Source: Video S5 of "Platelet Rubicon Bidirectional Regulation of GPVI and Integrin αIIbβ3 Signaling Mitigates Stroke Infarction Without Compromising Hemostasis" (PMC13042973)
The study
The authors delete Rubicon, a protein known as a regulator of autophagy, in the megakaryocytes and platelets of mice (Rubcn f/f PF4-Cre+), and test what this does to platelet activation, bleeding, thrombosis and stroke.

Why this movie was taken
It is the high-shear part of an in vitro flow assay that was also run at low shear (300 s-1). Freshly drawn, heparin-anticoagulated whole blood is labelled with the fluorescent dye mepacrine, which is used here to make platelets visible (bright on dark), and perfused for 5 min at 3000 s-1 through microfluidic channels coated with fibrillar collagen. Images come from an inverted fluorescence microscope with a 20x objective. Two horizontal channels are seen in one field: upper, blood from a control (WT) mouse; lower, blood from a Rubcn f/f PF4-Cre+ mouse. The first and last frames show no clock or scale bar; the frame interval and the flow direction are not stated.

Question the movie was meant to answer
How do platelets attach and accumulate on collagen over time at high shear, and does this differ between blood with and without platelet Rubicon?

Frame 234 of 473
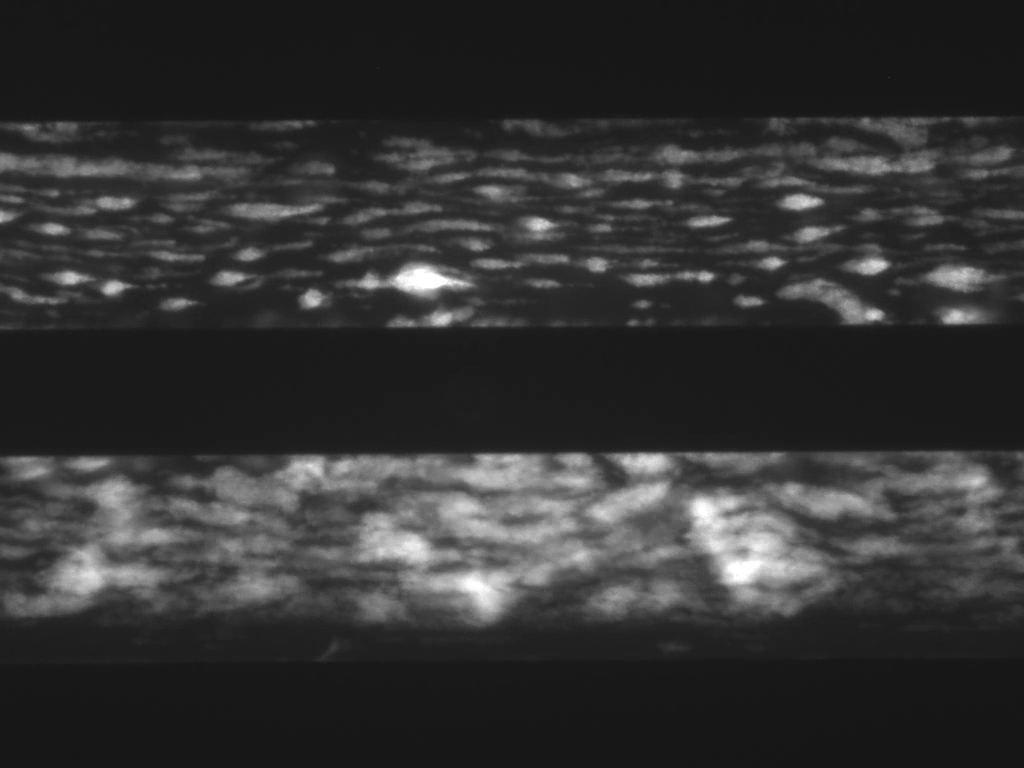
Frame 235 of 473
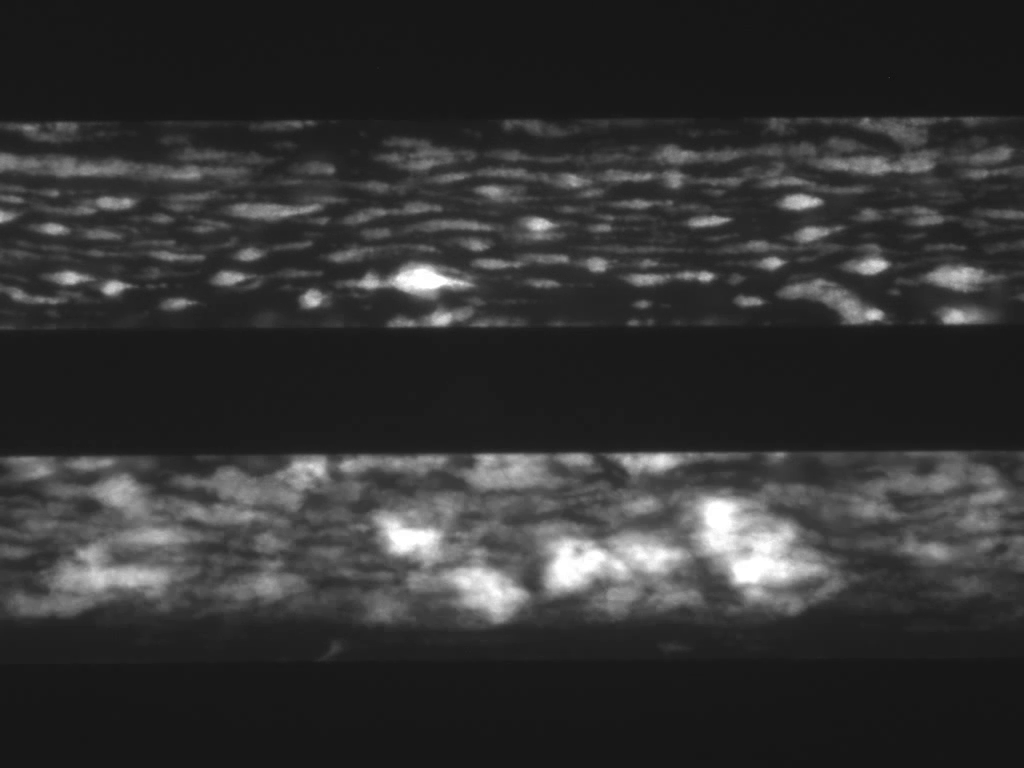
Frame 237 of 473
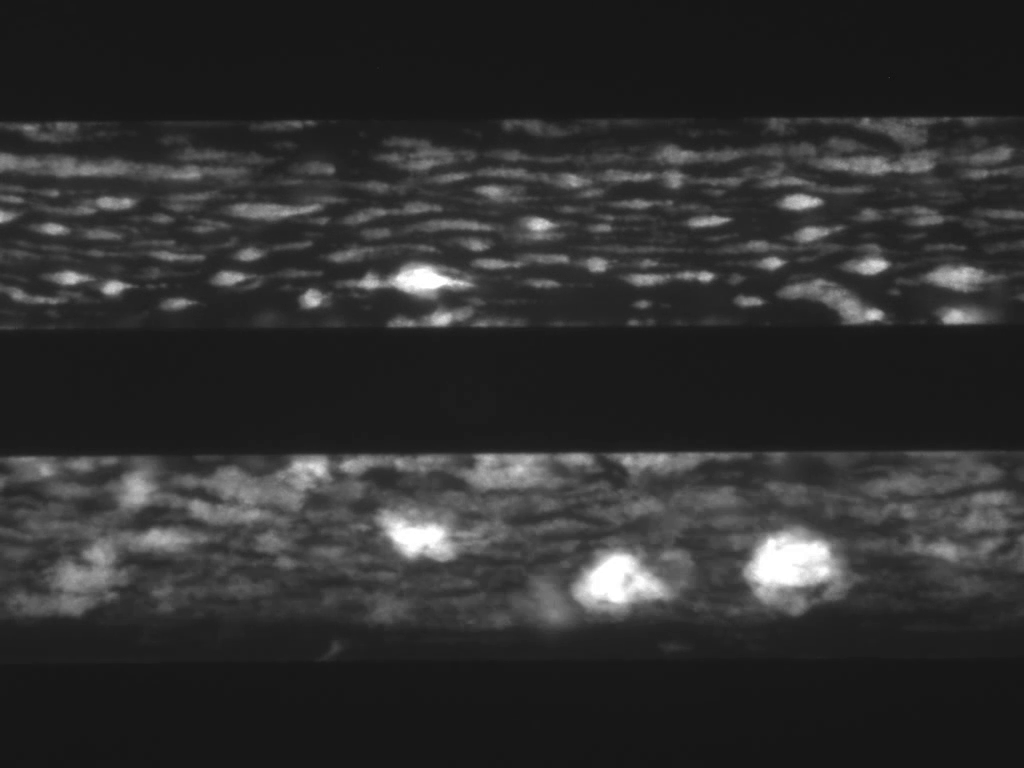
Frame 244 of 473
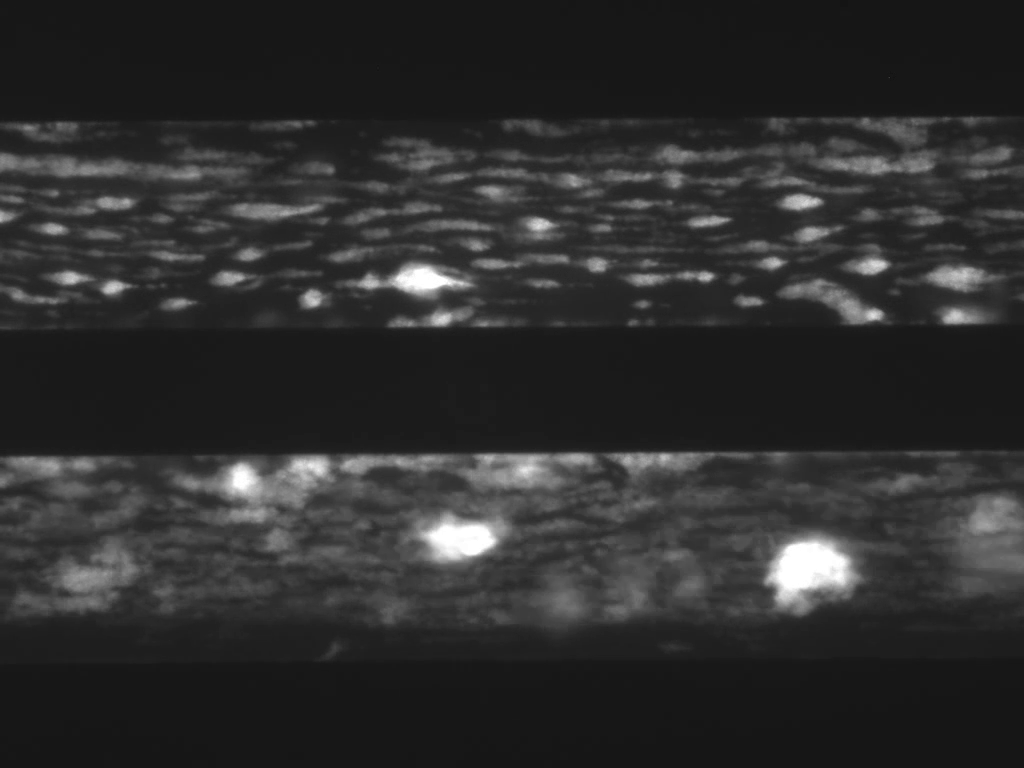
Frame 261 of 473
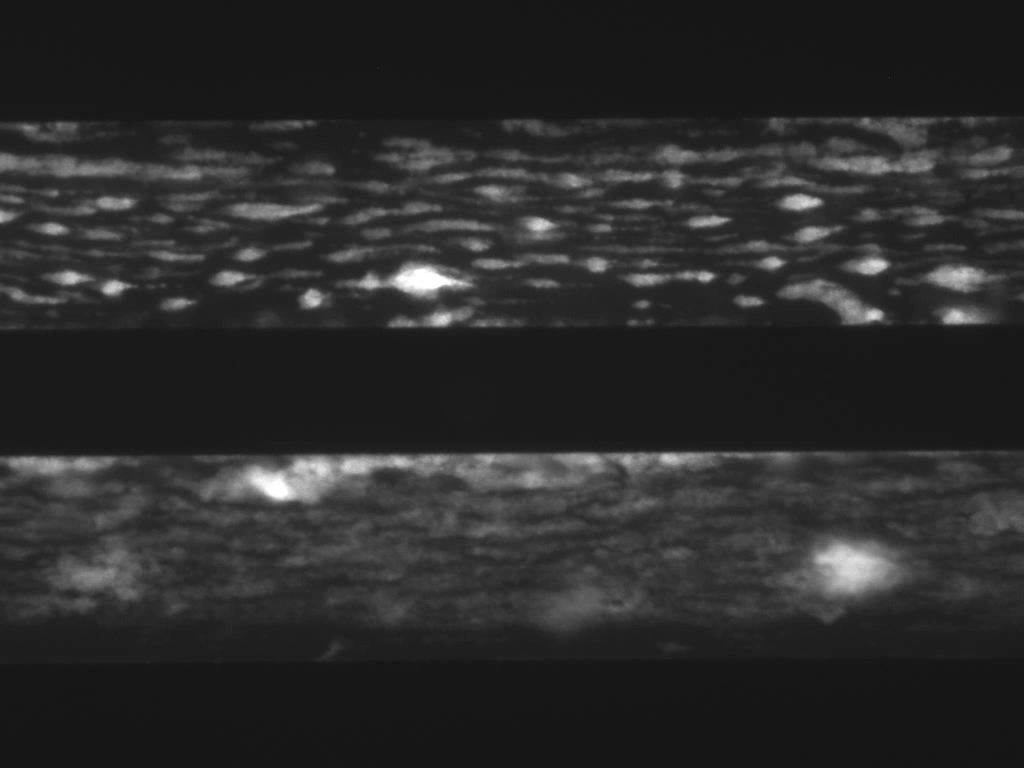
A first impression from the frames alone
The thrombus sheet fails as cohesive blocks and leaves a patterned platelet floor, as if it splits between platelet layers. Seen: by 232 a block of neighbouring rows has jammed into a wedge. By 235 the mid-channel sheet has become dense clumps, by 237 there are a few rounded masses, and by 262 these are gone. The vacated floor stays mepacrine-positive with fine flow-aligned streaks and narrow dark furrows, and is not like the dark bare strip. Established: at high shear, platelets hold collagen through GPVI and α2β1, and hold each other through αIIbβ3, fibrinogen and VWF. Inference: lateral αIIbβ3 cohesion and attachment of the first layer to collagen both outlast a weak plane between a strongly activated basal layer and less activated upper layers. That would be a delamination mode of thrombus failure, different from single-platelet shedding or peeling from collagen. Whether Rubicon loss causes it is unknown, because control was not under equal drag.

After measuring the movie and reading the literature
Clot sheet slides, tears away, leaves platelet floor
In one channel of fast-flowing blood lacking platelet Rubicon, the upper part of a platelet sheet slid downstream, gathered into dense lumps and washed away, leaving a thinner stained floor that still partly carries the pattern of the platelet rows laid down earlier.

Platelets in a thrombus must grip the collagen below and grip one another. This movie catches one Rubicon-deficient thrombus giving way. It is one tear in one channel; there is no depth stack, no flow record and no second high-shear movie of this genotype, so which bond failed is untested.

The event is real. Between frames 233 and 237 the lower channel changes about twenty times faster than before, while the upper channel does not. Signal is almost conserved from 234 to 235 as dense clumps appear, and only then falls. Three masses slide downstream and leave in turn; the last is gone at 262.

The remaining floor is not only blur, dye or a codec ghost. It matches the frame-121 rows, at the same position, under 3 of 3 lost masses and in 27 of 44 patches, against 3 of 44 with a flipped map. The sheet was also sliding beforehand: in 27 of 36 paired patches it had moved over 5 px more than the floor, with the reverse in 1. The same tracker finds 0 of 44 such moves in the upper channel and a still floor after the tear. Sliding quickened after about frame 181. I take failure within this thrombus, above its base, as the best explanation (about 70%).

Several measurements speak against a simple version. Seventeen of 44 floor patches fail the match. The floor's gaps are brighter and its rows dimmer than at frame 121, and it fades further, so a single clean layer is not shown. A direct 121-to-232 match gives 22 of 44 patches within 6 px, which fits floor showing through the sheet but also partial sliding; growth alone can move some patches. The control is weak, because its growth stops at about frame 154 and its aggregates recoil upstream, suggesting that drag fell. A plane between strongly and weakly activated layers, and any role of Rubicon in the failure mode, remain inference.

The paper reports the instability, plots the fall in covered area and prints stills showing the streaked floor; its scheme and supplement add no failure mode. The nearest known result is Syk inhibition stripping collagen thrombi to a retained monolayer; beta3 mutants shed large loose blocks. What is left as new is measured sliding over a still readable base before block loss, in a single event. Layer-coded platelets, confocal stacks and recorded flow in several channels per genotype would settle it.

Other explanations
1. Peeling from collagen, with floor signal from blurred light, free dye or blood: about 10%. For: low floor contrast, brighter gaps. Against: row match in 27 of 44 patches (null 3 of 44) and under 3 of 3 lost masses; bare strip stays at 31-33.
2. New platelets deposited after the tear: about 10%. For: the upper-edge band regrows, 74 to 96 over 286-379. Against: the pattern is present by 240-246 and the mid-channel floor dims. Mixed old and new material is not excluded, since gaps are filled.
3. Tops of aggregates sheared off at varied depth with no distinct plane (ordinary shell embolization): a sub-form of the best explanation, about 40%. For: thicker residual patches near x=80 and at the wedge site.
4. Trigger from a flow change or upstream embolus: about 30% as contributor. For: many regions fail within 2-3 frames; sliding clumps from about 180. Flow not recorded. Against: sliding began about 50 frames earlier.
5. Genotype as the cause of this failure mode: untestable. Upper growth stops at about 154 and aggregates recoil upstream 0.6-1.1 px by 230, suggesting (inference) that drag fell, so this control is not fair. The group data (n=8 and 9) support instability, not its mode.

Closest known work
Nearest: PMC8745592 (opened). Syk inhibition of formed thrombi on collagen at 1000 s-1 detaches platelets, 'eventually forming a monolayer'; a single layer is retained, independent of adhesion. Same: upper platelets lost, base kept. Left as new here: en bloc loss after measured sliding over a base that keeps its row map, in one movie.
PMC5576334 (opened): beta3 DiYF mice with defective outside-in signalling shed loose thrombi, in part or whole, as pieces over 100 um in vivo. Same: block loss with the signalling defect claimed here. Differs: no retained row map; reduced adhesion to collagen.
PMC2853564 (opened): P2Y12 blockade or deficiency raises embolization of single or clustered platelets at shear above 500 s-1; monolayer on plaque in deficient blood. Differs: no sliding or tear followed.
PMC5813033 (opened): nitric oxide donor lowers thrombus height about 30% at unchanged area; authors infer upper layers.
PMC7675984 (abstract only): adhesive and cohesive failure of bulk clots.
PMC12520524 (abstract only): creep-induced fatigue rupture of fibrin clots.

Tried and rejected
Splice, refresh or whole-camera artefact: upper channel unchanged at the tear. Codec ghost: no step in the row match at refresh frames. Field drift: wall-fibre patch within about 1.3 px. Tracker bias: same method gives 0 of 44 moved patches in the upper channel and median 0 px on the floor after the tear. Free dye or blood as the floor: checks. First flipped null used selected patches and was weak (23% passed r>0.4); replaced by unselected counts with a shift limit. Transient-object count as a flow test in the upper channel: not decisive. Floor brightness as a layer count: no calibration. In vivo movies seen only at coarse sampling; file-to-video pairing taken from the file list.

